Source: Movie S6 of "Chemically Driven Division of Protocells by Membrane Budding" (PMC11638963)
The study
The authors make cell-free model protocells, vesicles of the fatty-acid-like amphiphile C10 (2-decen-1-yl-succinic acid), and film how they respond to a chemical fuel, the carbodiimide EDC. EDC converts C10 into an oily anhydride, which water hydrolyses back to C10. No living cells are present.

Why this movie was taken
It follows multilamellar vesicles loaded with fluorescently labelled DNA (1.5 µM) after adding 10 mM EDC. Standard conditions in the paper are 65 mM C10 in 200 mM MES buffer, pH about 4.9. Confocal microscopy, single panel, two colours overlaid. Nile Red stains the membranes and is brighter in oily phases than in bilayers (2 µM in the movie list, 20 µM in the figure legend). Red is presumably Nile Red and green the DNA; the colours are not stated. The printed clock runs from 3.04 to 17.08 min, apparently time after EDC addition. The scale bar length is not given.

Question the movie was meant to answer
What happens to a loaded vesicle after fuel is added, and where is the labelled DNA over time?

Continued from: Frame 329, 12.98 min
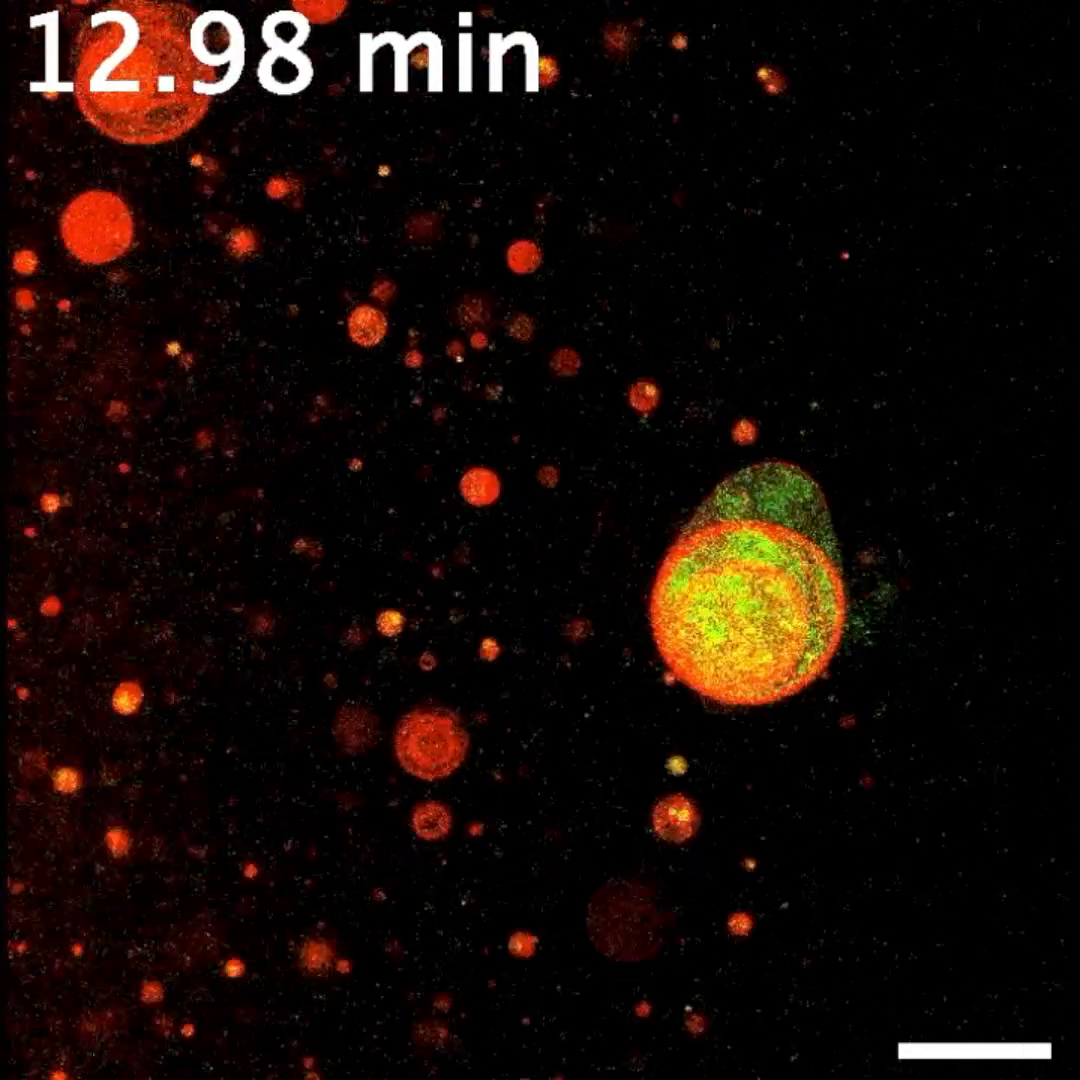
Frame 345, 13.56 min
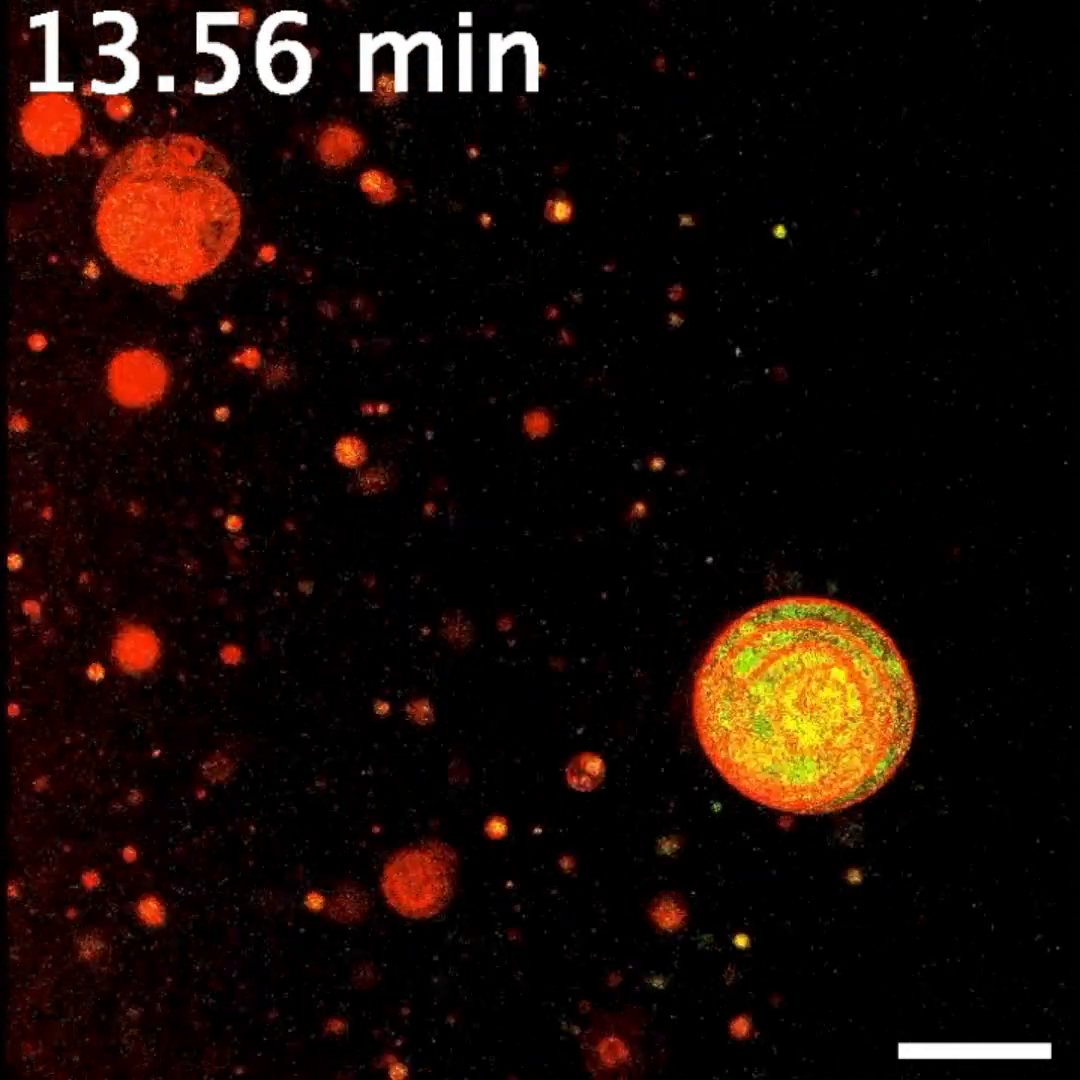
The loaded vesicle still keeps its dense multilamellar stack and DNA, but its thin-walled lobe is no longer visible. The stack's cross-section widens by about 15%, mostly by 13.24 min, and its interior resolves into nested lamellae with DNA-rich layers between them, as a slice nearer its middle should show.

The lobe first narrows while still projecting about as far, then is absent by 13.42. Over that same step a ringed neighbour turns evenly filled, so a change of slice probably hides the lobe; tilt, retraction or detachment remain possible. By 13.48 almost the whole rim of the stack borders directly on the bath, whereas DNA-containing water flanked about half of it at 10.42 and still did at 12.44. The parent has therefore probably lost outer space to the bodies seen outside it, although some could lie above or below this slice. Those bodies are out of view too, and no DNA cloud marks a rupture; quick dilution could go unseen.

The ringed neighbour again shows that even Nile Red filling does not prove oil. The large filled body stays smooth as its section narrows, keeping it the best oil candidate. A larger nested neighbour now looks largely filled beside a paler cap, from either oil accumulation or an off-centre cut.

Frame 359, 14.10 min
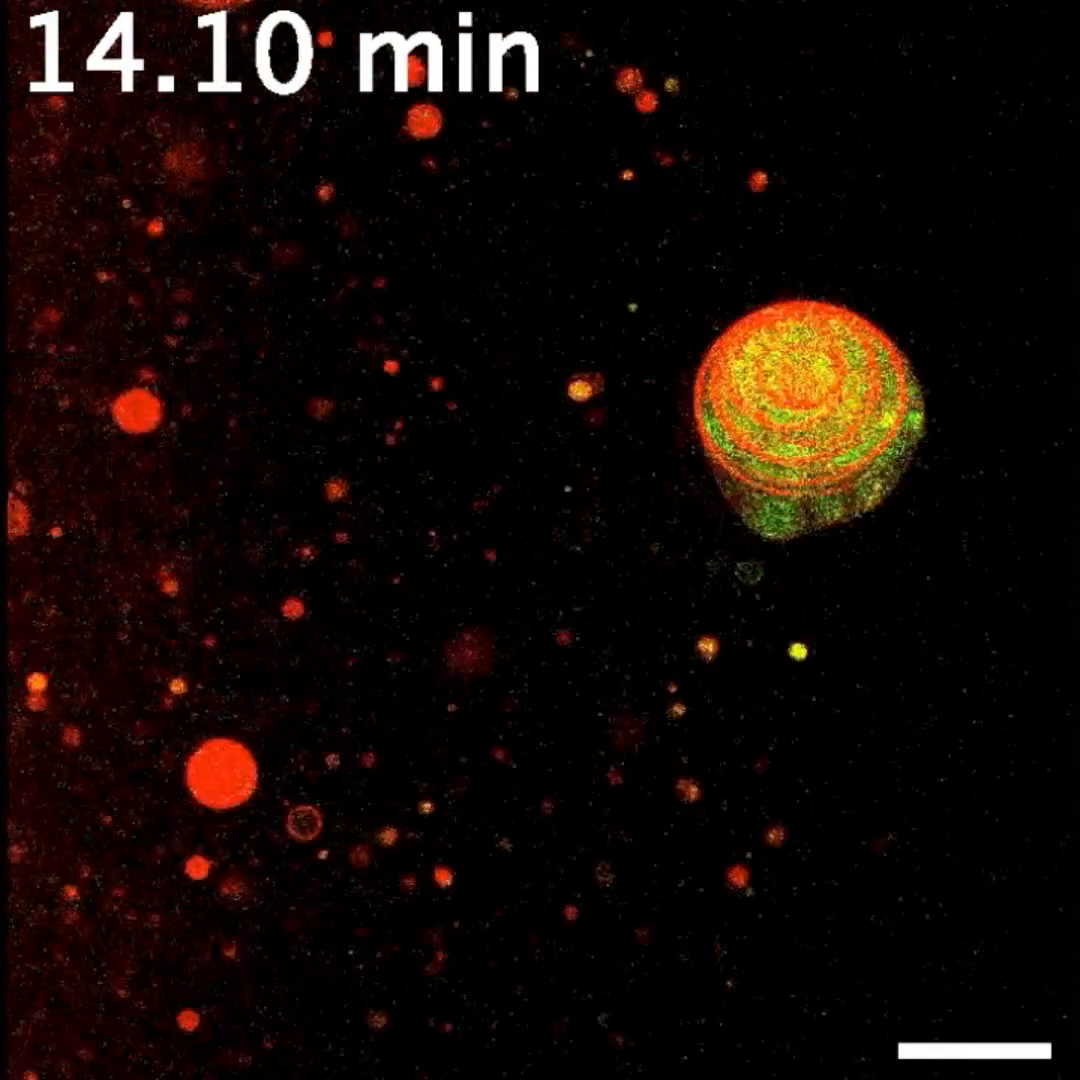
The loaded vesicle still has a DNA-containing lobe, so complete loss of it is unlikely, though part may have been shed. Its stack first narrows by about 30% to a compact, nearly filled profile as a crowd of neighbours comes into view. Among them at 13.70 min, a round DNA-carrying vesicle lies close outside the stack and two dim bodies with weaker DNA signal lie farther off. They resemble those seen near 12.9 and may be daughters travelling with the parent at another height. By 13.88 the stack is broad again, that crowd is gone and the lobe is back, which fits a slice moving in height rather than dissolving and regrowing membrane.

The lobe now shows a scalloped edge and faint internal divisions, so it is probably several thin-walled, DNA-filled compartments. The lamellae are off-centre, with DNA-rich water layers wider toward the lobe. Anhydride chemistry could be loosening that side, but this may be an older asymmetry. A faint small ring with weak DNA signal travels just beyond the lobe; budding was not seen. DNA does not spread visibly into the bath.

A smooth, evenly bright Nile Red-rich neighbour sits beside a clearly hollow small vesicle, making it another strong oil candidate.

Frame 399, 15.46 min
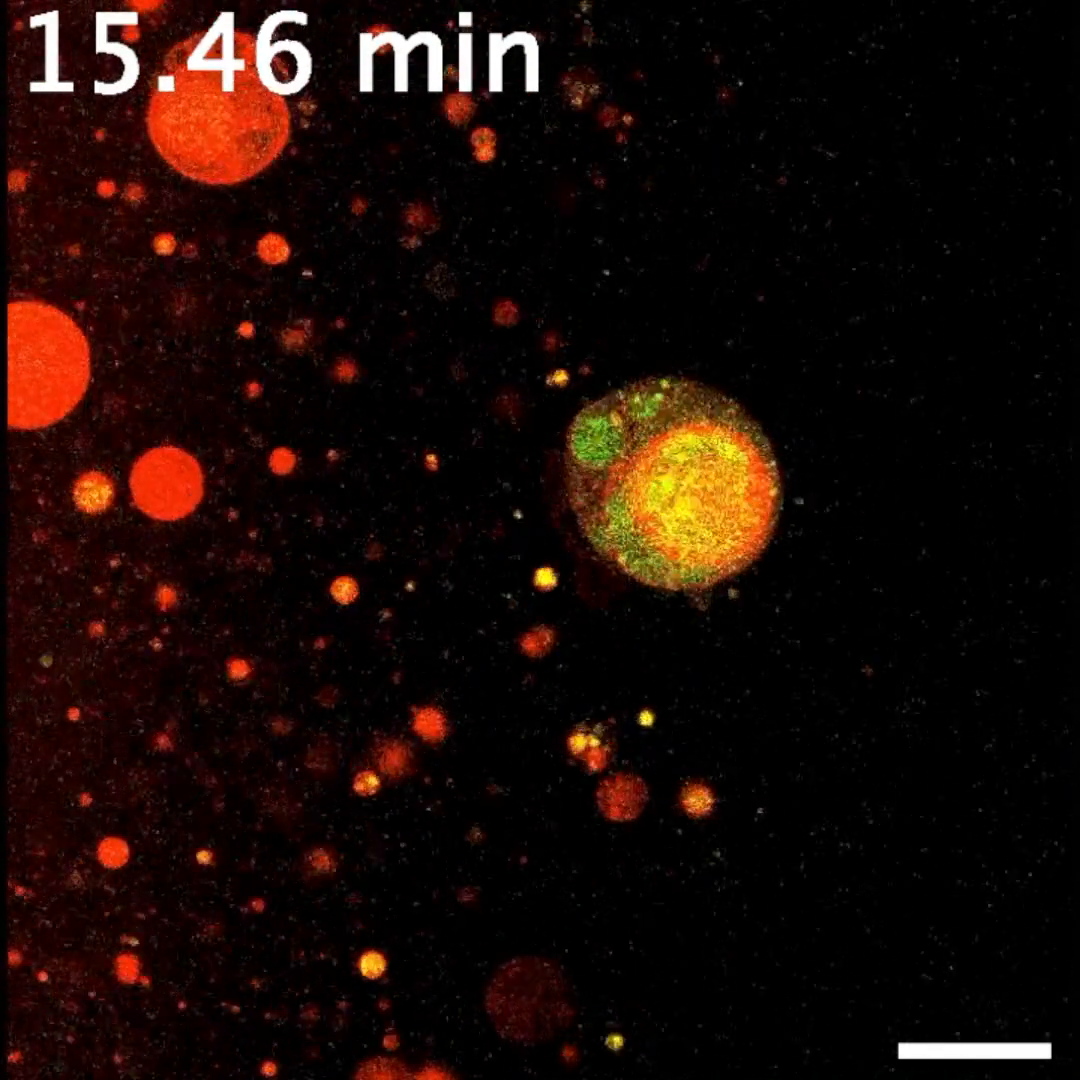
The loaded vesicle still holds its DNA at 15.5 minutes, and its outer space proves to be subdivided. What I called a lobe resolves into several rounded, DNA-rich compartments lying with the stack inside one thin, nearly round envelope, which supports my guess at 14.10. Dimmer space between them shows that the DNA is still unevenly partitioned.

The stack's cross-section narrows by about a third to 15.32 min, then partly widens again, while the whole body narrows much less. This reversal argues for a tilted or shifted off-centre stack rather than steady membrane loss, though peeling lamellae could have formed some compartments. Neighbours on one flank are again carried faster, and the compartments shift around the rim as shear rolling predicts. The core carries both labels, unlike DNA-excluding oil.

Large Nile Red-filled neighbours enter view. One smooth body keeps its size for 25 seconds, fitting an anhydride droplet; a larger grainy one encloses a darker pocket, so it may be a dense vesicle or oil with trapped water. DNA shows no spread into the bath.

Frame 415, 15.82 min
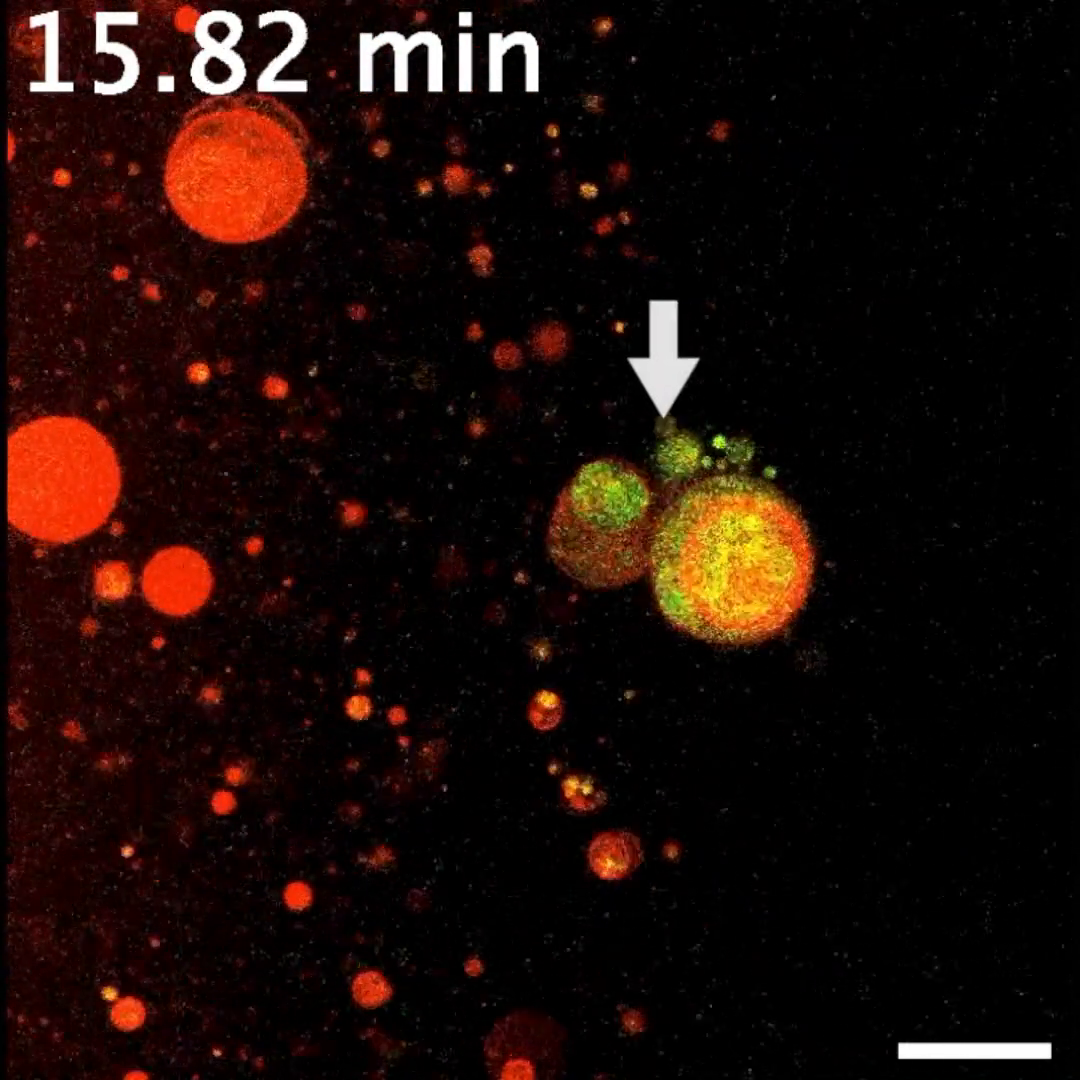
The loaded vesicle divides again, this time in full view: its near-round outer envelope opens between 15.50 and 15.60 min, and its inner compartments emerge as separate DNA-carrying vesicles. A short chain of two small DNA-rich ones and a tiny one sits outside the stack, while a thin-walled body holding another pulls away from it over the next 13 seconds. A smooth oil-like neighbour keeps its size across the step, so a focal shift alone is a poor explanation.

The daughters match compartments seen at 15.46, so they were probably pre-formed inside and released when the envelope tore or reshaped. Fuel chemistry could weaken that membrane by removing C10, or loosen it as hydrolysis returns C10; the movie cannot tell which. Shear may have helped.

Most visible DNA stays compartmentalised, but dilute loss from the dim outer space could go unseen. By 15.82 one small daughter gives way to tiny DNA-bright bodies, from fragmentation or focus. The stack remains multilayered and loaded. Faint contact between daughters may persist, so complete separation is unproven.

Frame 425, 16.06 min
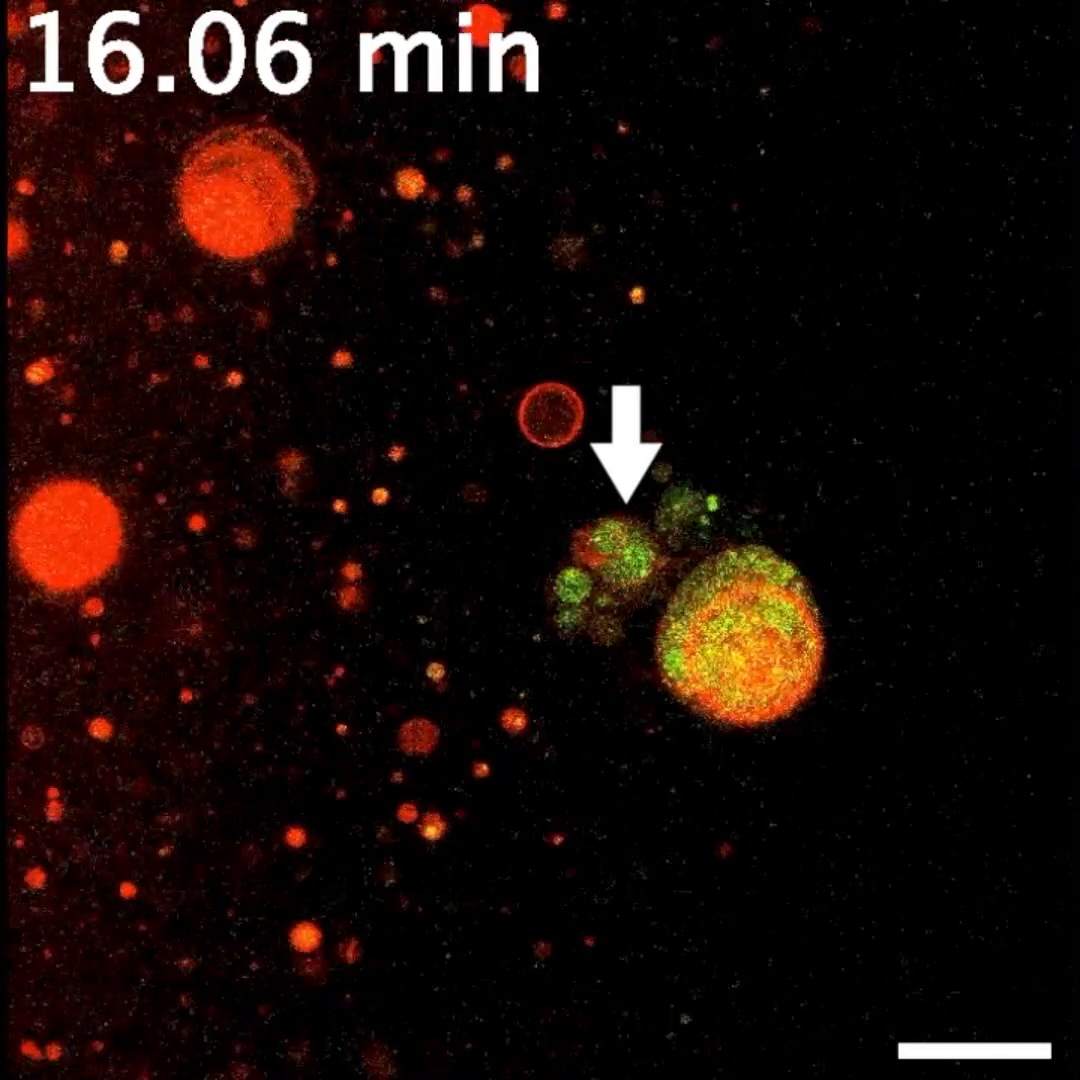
The thin-walled daughter changes shape as it leaves the stack. Its wall turns bumpy by 15.88 min and its clean outline fades by 15.96; by 16.02 a large DNA-rich compartment is seen with two small DNA-carrying vesicles and some fainter bodies beside it. The small ones lie beyond the faint Nile Red-stained halo that still surrounds the large compartment. They could be compartments freed through the weakened or remodelled C10 wall, or bodies that lay at another height.

Whether the wall has opened is not shown. The slice is moving: the stack's section narrows over the same seconds, a small oil-like neighbour blurs out, and a DNA-poor vesicle sharpens into a thin ring. A slice grazing a body packed with compartments would also look like a loose cluster.

The daughters stay close, with faint Nile Red-stained material still bridging them to the stack, so complete separation remains unproven. The stack is still multilayered and loaded, with a broader DNA-rich zone toward the daughters. Visible DNA remains in compartments, though leakage from any opened space could go unseen.

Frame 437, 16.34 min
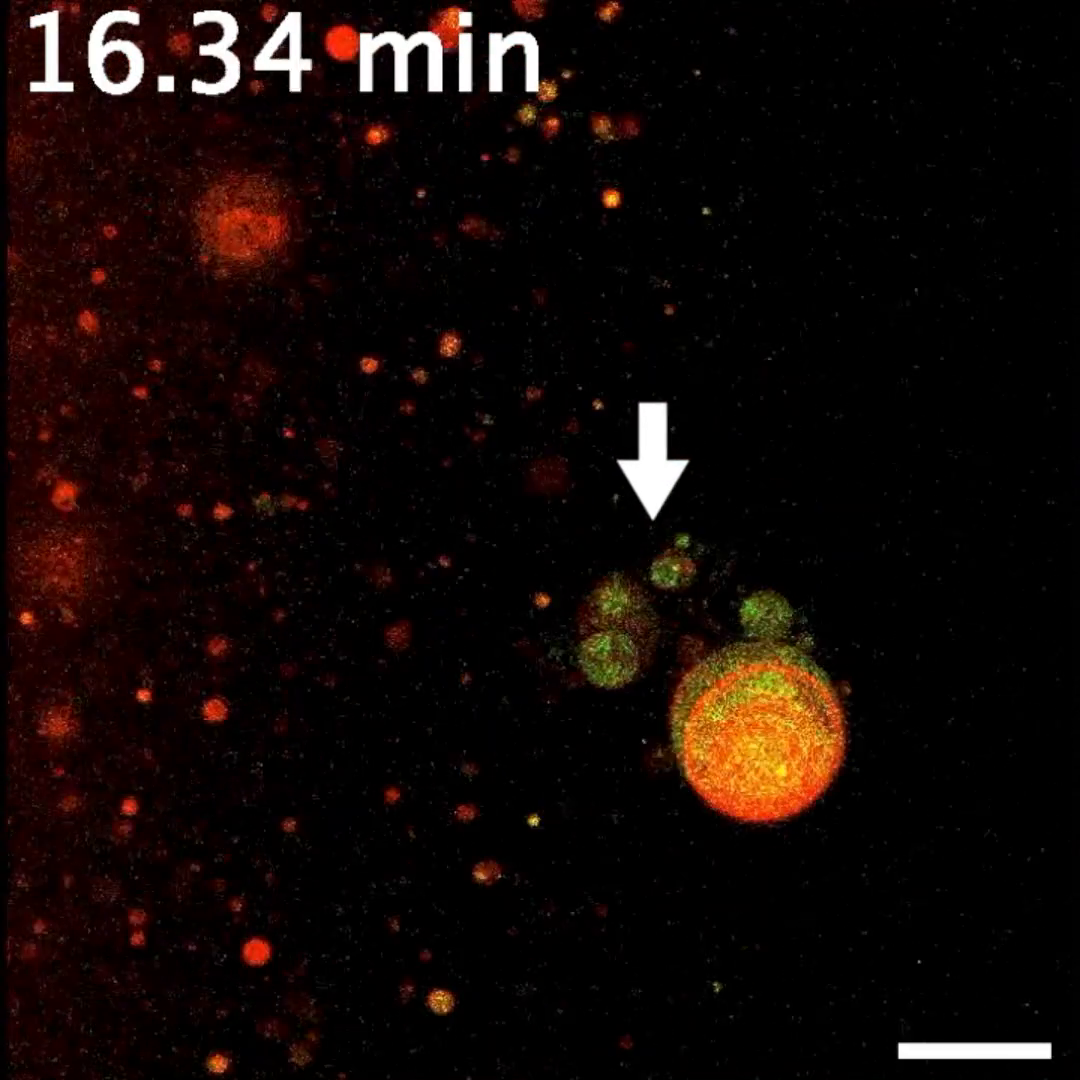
The loaded vesicle probably sheds another compartment. Around 16.20 min a round, DNA-rich daughter and a smaller companion appear against the stack's edge, where DNA had filled a crescent under the outer membrane. The stack's section is then about a third narrower, so a new slice could have exposed them. But the larger daughter still sits outside when the stack is broad again at 16.34, unlike at 16.06, which favours real release or bulging of the C10 membrane. It may still be attached.

The stack itself is not dissolving: it widens again within seconds. Large oil-like neighbours barely change while it narrows, so it probably tilts or shifts height. Afterwards they blur and the thin-ringed vesicle shrinks from view, so the slice moves too.

Two DNA-rich compartments now lie within a faint Nile Red-stained body at the place of the earlier thin-walled daughter. This favours a wall that stayed at least partly closed, with the loose cluster at 16.06 a grazing view. DNA remains concentrated in the stack and daughters, with no visible spread into the bath.

